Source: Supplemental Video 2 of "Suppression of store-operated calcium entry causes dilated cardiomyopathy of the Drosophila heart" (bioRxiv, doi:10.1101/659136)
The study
Store-operated calcium entry lets calcium into cells when internal stores run low; Stim is the store sensor and Orai the channel. The authors reduce Stim or Orai by RNAi in the fly heart and examine heart contraction, myofibrils, development and lifespan.

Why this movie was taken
It is part of the intravital imaging of intact adults, used alongside optical coherence tomography. It shows the heart of an adult with Stim RNAi driven by tinC-GAL4 (heart driver); the matching control is Supplemental Video 1. Methods give five-day-old males, glued dorsal side down and imaged through the dorsal cuticle after recovery from brief CO2. Cardiomyocytes express tdTomato (R94C02 enhancer), shown in greyscale; it marks the heart muscle and is not a calcium sensor. Single panel, widefield camera. Acquired at 200 frames per second, playback stated as slowed to 100. The printed clock runs 0.000 to 2.990 s; about half of the file's 600 frames are distinct. Scale bar 50 µm.

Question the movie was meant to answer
How do the heart walls move during beating in this animal, and how wide is the heart when relaxed and when contracted?

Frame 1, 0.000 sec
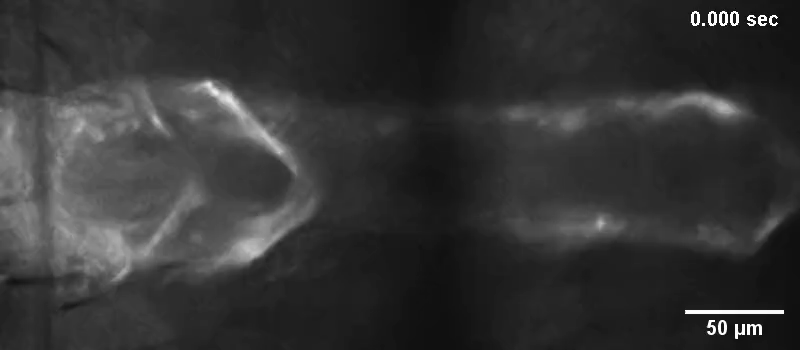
The adult fly heart is a muscular tube beneath the dorsal abdominal cuticle. Paired cardiomyocytes form its wall, ostia admit hemolymph, and internal valve cells help direct flow. The beat is myogenic: depolarisation admits calcium, the sarcoplasmic reticulum releases more, myofibrils shorten circumferentially and the lumen narrows; calcium reuptake then lets the wall relax. Stim senses falling store calcium and opens Orai channels to permit refilling. This animal expresses Stim RNAi in the heart, so the movie tests whether cardiomyocytes with reduced Stim still move the walls normally. tdTomato reports wall position, not calcium.

Here the heart appears open, probably relaxed or nearly so. In the chamber beside the scale bar, two roughly parallel cardiomyocyte walls enclose a broad dark lumen, some 55–65 µm apart. A single frame cannot establish that this is maximal relaxation. At the opposite end, probably the anterior conical chamber, strongly labelled muscle bands converge obliquely, and thinner paired strips project inward; these may be ostial or valve-associated cells, but their identity is uncertain. The walls fade between the two regions, probably because pigmented cuticle blocks light rather than because muscle is missing. The next frames should show how far, and how synchronously, these walls move inward.

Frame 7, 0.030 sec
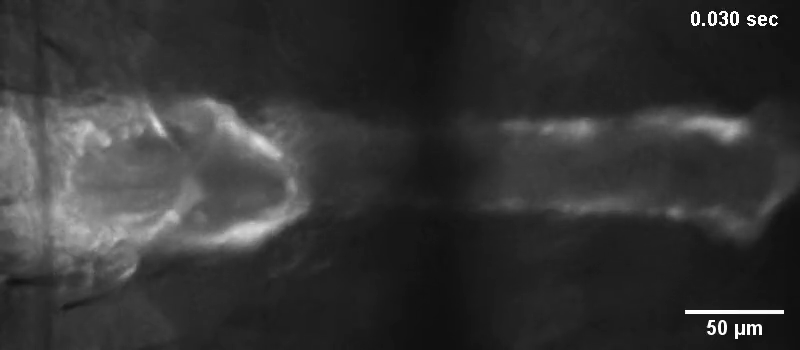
The heart has entered systole: the cardiomyocytes of both visible regions are shortening and drawing the walls inward. In the middle of the chamber beside the scale bar, the outer width falls from about 72 to 48 µm, roughly a third. The walls already move about 4 µm in the first 5 ms, so contraction here was probably just starting in the opening frame. The oblique bands of the probable conical chamber hold still for about 5 ms and then follow, a few milliseconds behind, so excitation probably spreads along the tube towards them.

Myofibril shortening driven by calcium influx and sarcoplasmic reticulum release is the likely cause, though calcium is not measured. One inner strip shortens and thickens, consistent with a contracting valve or ostial cell, but closure is not evident. The chamber's far end keeps its flared shape, yet its wall is drawn in too, from about 77 to 59 µm. Stim RNAi has not abolished contraction; whether its depth is normal needs the minimum width and the control.

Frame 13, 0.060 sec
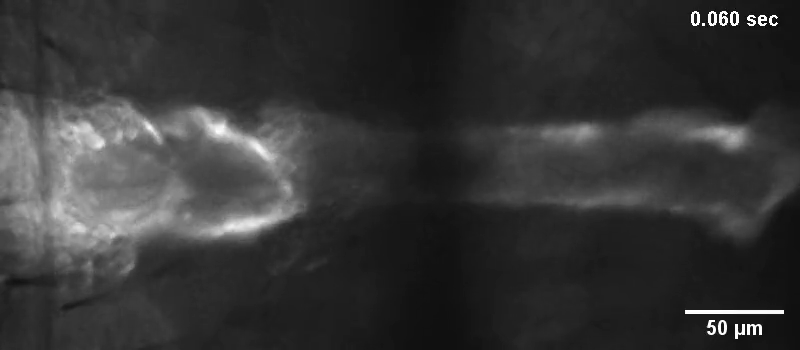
The heart has reached end-systole: shortening of the cardiomyocytes slowed over the last 15 ms, and both chambers were narrowest at about 0.055 s. In the middle of the chamber beside the scale bar, the outer width has fallen from about 48 to 43 µm and is now only starting to turn. Force is probably balanced by wall stiffness and the remaining hemolymph, or calcium release is waning; the tdTomato cannot distinguish these. The chamber is roughly 40% narrower than at the start but still open.

The probable conical chamber, which started slightly later, narrows further over this interval, by about 13 µm, while one oblique band bunches into a thick, bright knot, consistent with local muscle shortening. It reaches its minimum together with the other chamber. The inner strips approach each other near the midline, making valve or ostial closure more plausible, though overlap out of focus could mimic it. The flared end has narrowed by some 22 µm in all, proportionally less than mid-chamber, so any tethering there is only partial.

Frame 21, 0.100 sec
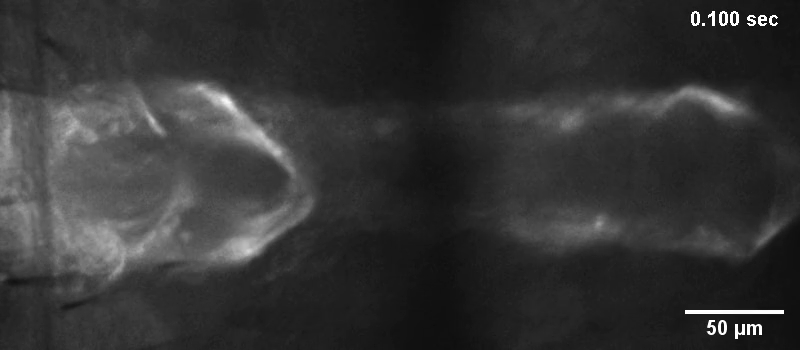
The heart has switched from systole to diastole: its cardiomyocytes relax and the walls spring outward. In the chamber beside the scale bar, the outer width at mid-chamber is still about 47 µm at 0.065 s, jumps to about 63 µm by 0.075 s and levels off near 75 µm by 0.095 s, slightly wider than in the opening frame. Relaxation thus takes less time than contraction, probably because calcium reuptake and cross-bridge detachment release a wall that elastic recoil and suspending fibres pull open. Against this relaxed width, the narrowing was about 40%; whether that is normal needs the control.

The probable conical chamber barely widens until about 0.070 s, then opens quickly, and its bunched knot stretches into a smooth band. It therefore relaxes about 15 ms later, in line with its slightly later start of contraction, although greater local stiffness could also delay it. The inner strips separate slightly, consistent with valve or ostial opening. The flared end widens by some 25 µm with the rest of the chamber.

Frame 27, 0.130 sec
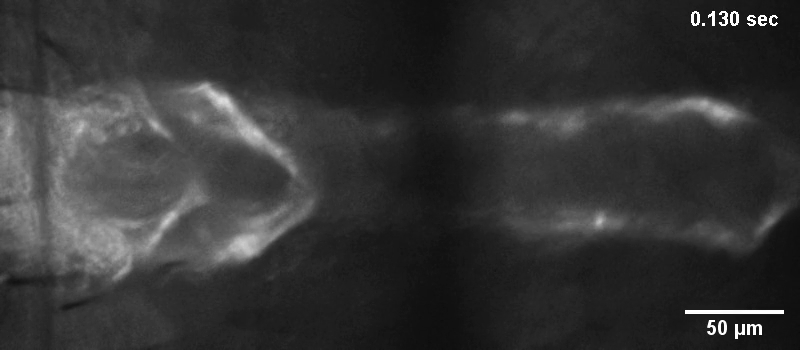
The heart holds in diastole, then begins its second systole. In the chamber beside the scale bar, the cardiomyocyte walls stay almost still until about 0.120 s, a pause in which the relaxed lumen is probably filling through the ostia. They move inward by 0.125 s and further by 0.130 s: the chamber has narrowed by roughly 8–10 µm, and the arched wall flattens as its cells shorten. Measured from one contraction to the next, a beat takes about 0.12 s, roughly 8 per second.

In the probable conical chamber, the inner strip straightens from about 0.110 s and is taut and bright by 0.130 s, while the outer wall there narrows clearly only after 0.130 s, again behind the other chamber. Valve or ostial cells may therefore be activated before the wall beside them, at about the time the other chamber starts, although passive tension from filling could also do this. With reduced Stim, the heart still re-excites promptly, but store calcium remains unmeasured.

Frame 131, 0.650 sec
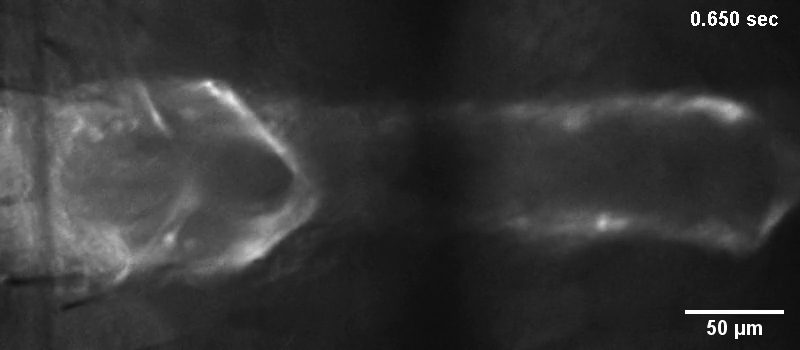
The next systole is just beginning after four more complete beats: cardiomyocytes in the chamber beside the scale bar have already drawn the walls in by 8–10 µm from their relaxed width, while the probable conical chamber is still fully open. The preceding cycle closely repeats the first: the outer width at mid-chamber falls from about 78 to 43 µm by 0.570–0.585 s, then returns to about 78 µm by 0.610 s. Neither width has visibly fallen off, so each relaxation probably restores calcium enough for an equal next beat, despite Stim RNAi. That does not show that the stores are normal. Beats come every 0.12–0.14 s.

The conical chamber is barely narrowed at 0.535 s, when the other is clearly contracting, and stays tight at 0.600 s, reopening by about 0.625 s. Its outer wall thus lags in both contraction and relaxation. A wave travelling towards it would explain this, although load or stiffness might contribute. The inner strip, taut at 0.130 s, is now slack with a bright clump although systole has begun, as it also was at the start of the beat near 0.250 s. Its early tightening is therefore not needed for every beat.

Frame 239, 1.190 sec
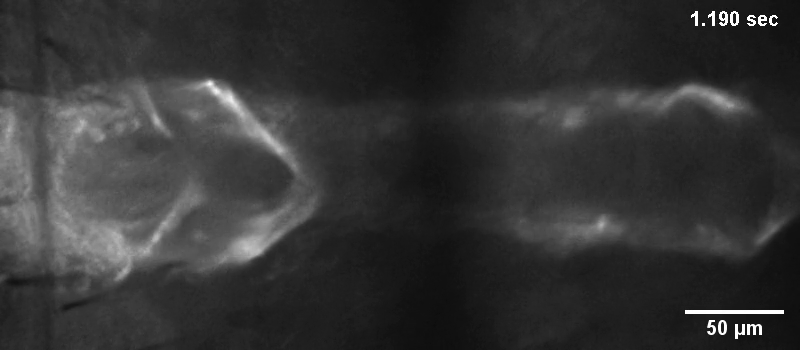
The heart has settled into a steady rhythm: in the current late diastole, after four more contractions, its cardiomyocytes still shorten and relax almost as before. Most intervals are 0.12–0.14 s, but the latest is longer, about 0.15 s, because the relaxed pause before it was extended. The chamber beside the scale bar narrows at mid-chamber from about 79 to 44 µm in outer width by 1.110 s and is open again by 1.140–1.150 s. Stim-reduced muscle therefore shows no obvious fatigue over the first 1.2 s. The probable conical chamber's outer wall is only about a third open at 1.140 s and fully open by 1.165 s, so its relaxation lag recurs.

The inner strip now tightens before the wall beside it in each beat. It folds during systole, stays slack with a clump through early diastole, then straightens between 1.175 and 1.190 s while both chambers remain open and the nearby walls barely move. The clump is therefore better explained by phase than by damage. The lead was longest in the extended pause, when the strip was tight by 1.040 s and the other chamber followed about 25 ms later. This favours early active tension in a probable valve or ostial cell over passive stretch, although pressure or pull from unseen tissue remains possible.

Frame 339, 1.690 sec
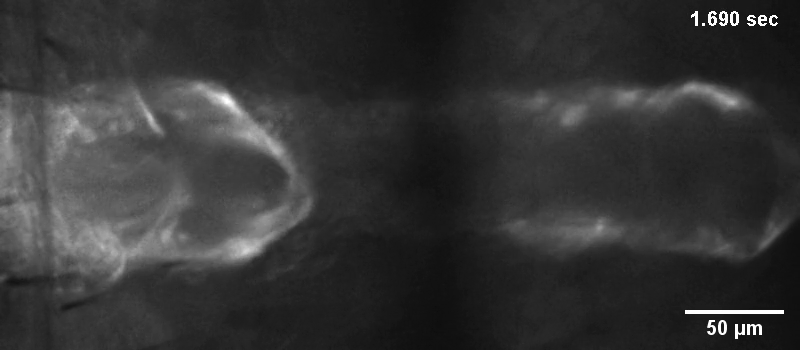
The heart keeps its rhythm and stroke: after four more contractions at 0.13–0.14 s each, its cardiomyocytes have just relaxed again. In the latest beat, the chamber beside the scale bar shortens across to roughly 55% of its open outer width by 1.640 s and is wide again by 1.675 s, much as before. Calcium cycling is therefore probably keeping pace beat to beat, although steady motion cannot show how full the stores are. The probable conical chamber again contracts about 10 ms later and reopens 15–20 ms later.

The inner strip also repeats its cycle: slack and clumped at 1.560 s, straight by about 1.580 s, then thicker and brighter by 1.590 s, when the wall beside it has barely moved and the other chamber is only starting to contract. The opposite strip's tip lengthens slightly towards it. Passive stretch should thin the strip, so this strengthens early active contraction of a probable valve or ostial cell, unless a focus shift brightens it. The strip leads its own wall by 10–25 ms but the other chamber by 15 ms at most, and not in every beat, so it need not start the wave; it may be a more excitable region at the conical end.

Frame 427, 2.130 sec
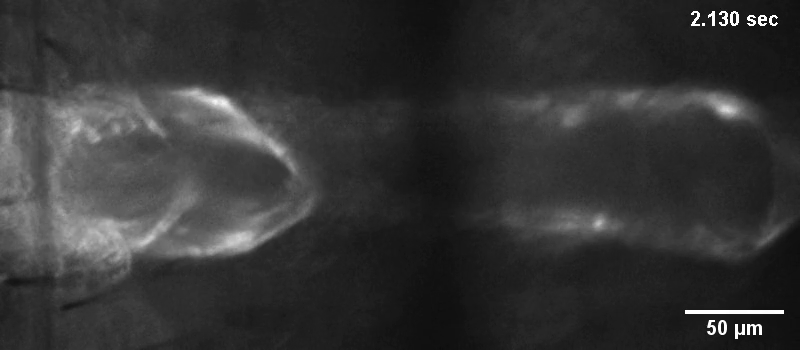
The two chambers are falling out of step: the probable conical chamber's cardiomyocytes are already drawing its walls in again, from about 85 to 80 µm, within 10 ms of reopening, while most of the chamber beside the scale bar is still close to its relaxed width. Until now the rhythm had held, with three more full contractions; in the latest, the chamber beside the scale bar narrows by nearly half, is tightest at 2.050–2.065 s and is open by 2.100 s, so Stim-reduced muscle shows no obvious loss of stroke.

The change began in the pause before that beat, which lasted longer than usual and stretched the interval to 0.16 s. The inner strip tightened by 1.970 s and the conical walls drew in slightly, from about 89 to 84 µm, then held there until the other chamber contracted from about 2.010 s. Both then shortened together, and the conical chamber relaxed about 20 ms after the other. Excitation probably arose early at the conical end but at first did not produce a full contraction there. Pressure or pull from unseen tissue could also tighten that end. The strip, slack after earlier beats, stays fairly straight and bright through this reopening, as if it never fully relaxed.

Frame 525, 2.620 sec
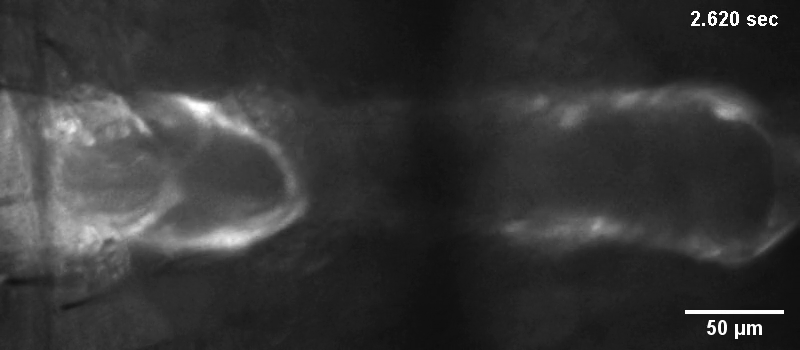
The heart keeps beating, but the order of its chambers has reversed, after one beat that stayed nearly confined to the conical end. Between 2.120 and 2.180 s the probable conical chamber contracted partly, from about 85 to 66 µm, while the chamber beside the scale bar only sagged by 6–12 µm and missed a full contraction, leaving about 0.23 s between full beats there. That conical beat probably failed to excite the other chamber fully, perhaps because it had only just relaxed. From about 2.215 s every beat starts at the conical end, about 20–25 ms ahead; at this frame its walls are already drawing in while the other chamber remains open.

Activation thus probably now travels away from the conical end, which explains its earlier lag better than fixed stiffness or load. Wild-type adult flies reverse heartbeat direction periodically [PMC5362267], and the conical chamber is a putative pacemaker for retrograde beats [PMC4087024], so this need not reflect Stim loss. The chamber beside the scale bar still narrows by over 40%, but reopens in two steps, taking about twice as long. The conical chamber now contracts further, to about 48 µm instead of 60, and opens less widely. The inner strip shortens almost with its wall. At the flared end, a thin loop shrinks with each systole, perhaps a valve or ostial rim, or a ring of muscle drawn in with the wall.

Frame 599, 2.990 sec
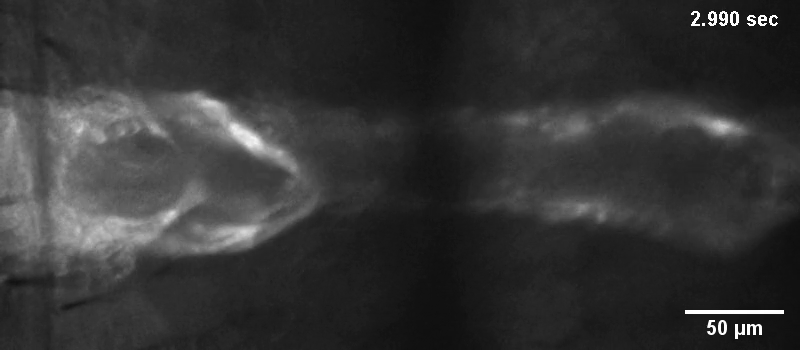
The movie ends with the heart relaxing from another systole, three contractions later at 0.12–0.15 s each, and the reversed order holds. Cardiomyocytes of the probable conical chamber draw in from about 2.880 s, some 15 ms before the other chamber narrows, and are clearly reopening by 2.960 s while that one is still tight. The probable wave from the conical end is therefore sustained, not a single early beat.

The chamber beside the scale bar narrows to about 43 µm in outer width at mid-chamber by 2.950–2.960 s and has regained 55–65 µm. It again opens slowly, and its flared end relaxes last. The loop there shrinks as systole deepens and has not clearly reopened; it may be a valve or ostial rim, but it could equally be a ring of muscle carried in by the wall.

In the full contractions over three seconds, then, this Stim RNAi heart cycles at mid-chamber between about 75–80 and 42–44 µm in outer width, shortening by over 40% without visible decline. Calcium release and reuptake probably support every full beat, but only the control can show whether either width is abnormal.

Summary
The adult fly heart is a myogenic muscular tube. Its cardiomyocytes shorten to expel hemolymph, then relax as calcium is cleared from the myofibrils. Here tdTomato tracks their walls while Stim RNAi may reduce store refilling.

The chamber beside the scale bar made 22 full contractions in 3 s, mostly 0.12–0.15 s apart. Until about 2.06 s it led: the probable conical chamber contracted about 10 ms and relaxed about 15 ms after it. In the long pause before the beat at 2.06 s, the conical end tightened early. Between 2.12 and 2.18 s it contracted partly, nearly alone, while the other chamber only sagged and missed a beat, leaving about 0.23 s between its full contractions. From about 2.215 s to the end, the conical chamber led every beat by about 20 ms. There was no progressive failure.

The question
Largely answered for this animal. The walls move inward over about 35 ms and spring back in about 20 ms (15–85% of the stroke); after the reversal, the chamber beside the scale bar reopens in two steps over about 40 ms. At mid-chamber there, the outer width is about 75–80 µm relaxed and 42–44 µm contracted, a shortening of over 40%, before and after the reversal. Measured between the bright wall lines, the first beat gives about 57 and 33–36 µm. The frames at 0.000 and 0.650 s are not fully relaxed, and the final frame is not a full contraction. The flared end cycles between about 84 and 53–55 µm. The conical chamber goes from about 92 to 60 µm before the reversal and from 84 to 47 µm after it.

In the matching control, measured the same way, the chamber beside the scale bar is narrower away from its flared end: before its own change of order, about 43–68 µm relaxed and 27–43 µm contracted, depending on the site. The Stim RNAi heart is thus wider in both phases, with no weaker shortening, but this is one animal each and the imaged sites may not match.

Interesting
1. The heart probably reversed its beat direction between 2.06 and 2.22 s, through a partial conical beat. I am confident of the order and less so of the cause; the conical end may have taken over as pacemaker. The control does the same: its conical region follows until about 2.05 s and leads from about 2.2 s, after a similar long interval. Wild-type adults reverse periodically [PMC5362267], so Stim loss is not needed. Calcium imaging along the tube in many animals would test the cause.

2. After the switch, the conical chamber opens less and contracts further, as both of its walls show. Altered filling, load or activation could explain this, as could a shift in focal plane. I am confident of the change and unsure of the cause; optical coherence tomography would help.

3. The inner strip tightened ahead of its own wall in most early beats, with its longest leads in long pauses, but not before the beats at 0.25 and 0.65 s. It may be a valve or ostial cell, or mark an excitable region near a second pacemaker. I am moderately confident of the timing and unsure of identity. A valve-specific marker with a calcium sensor would test it.

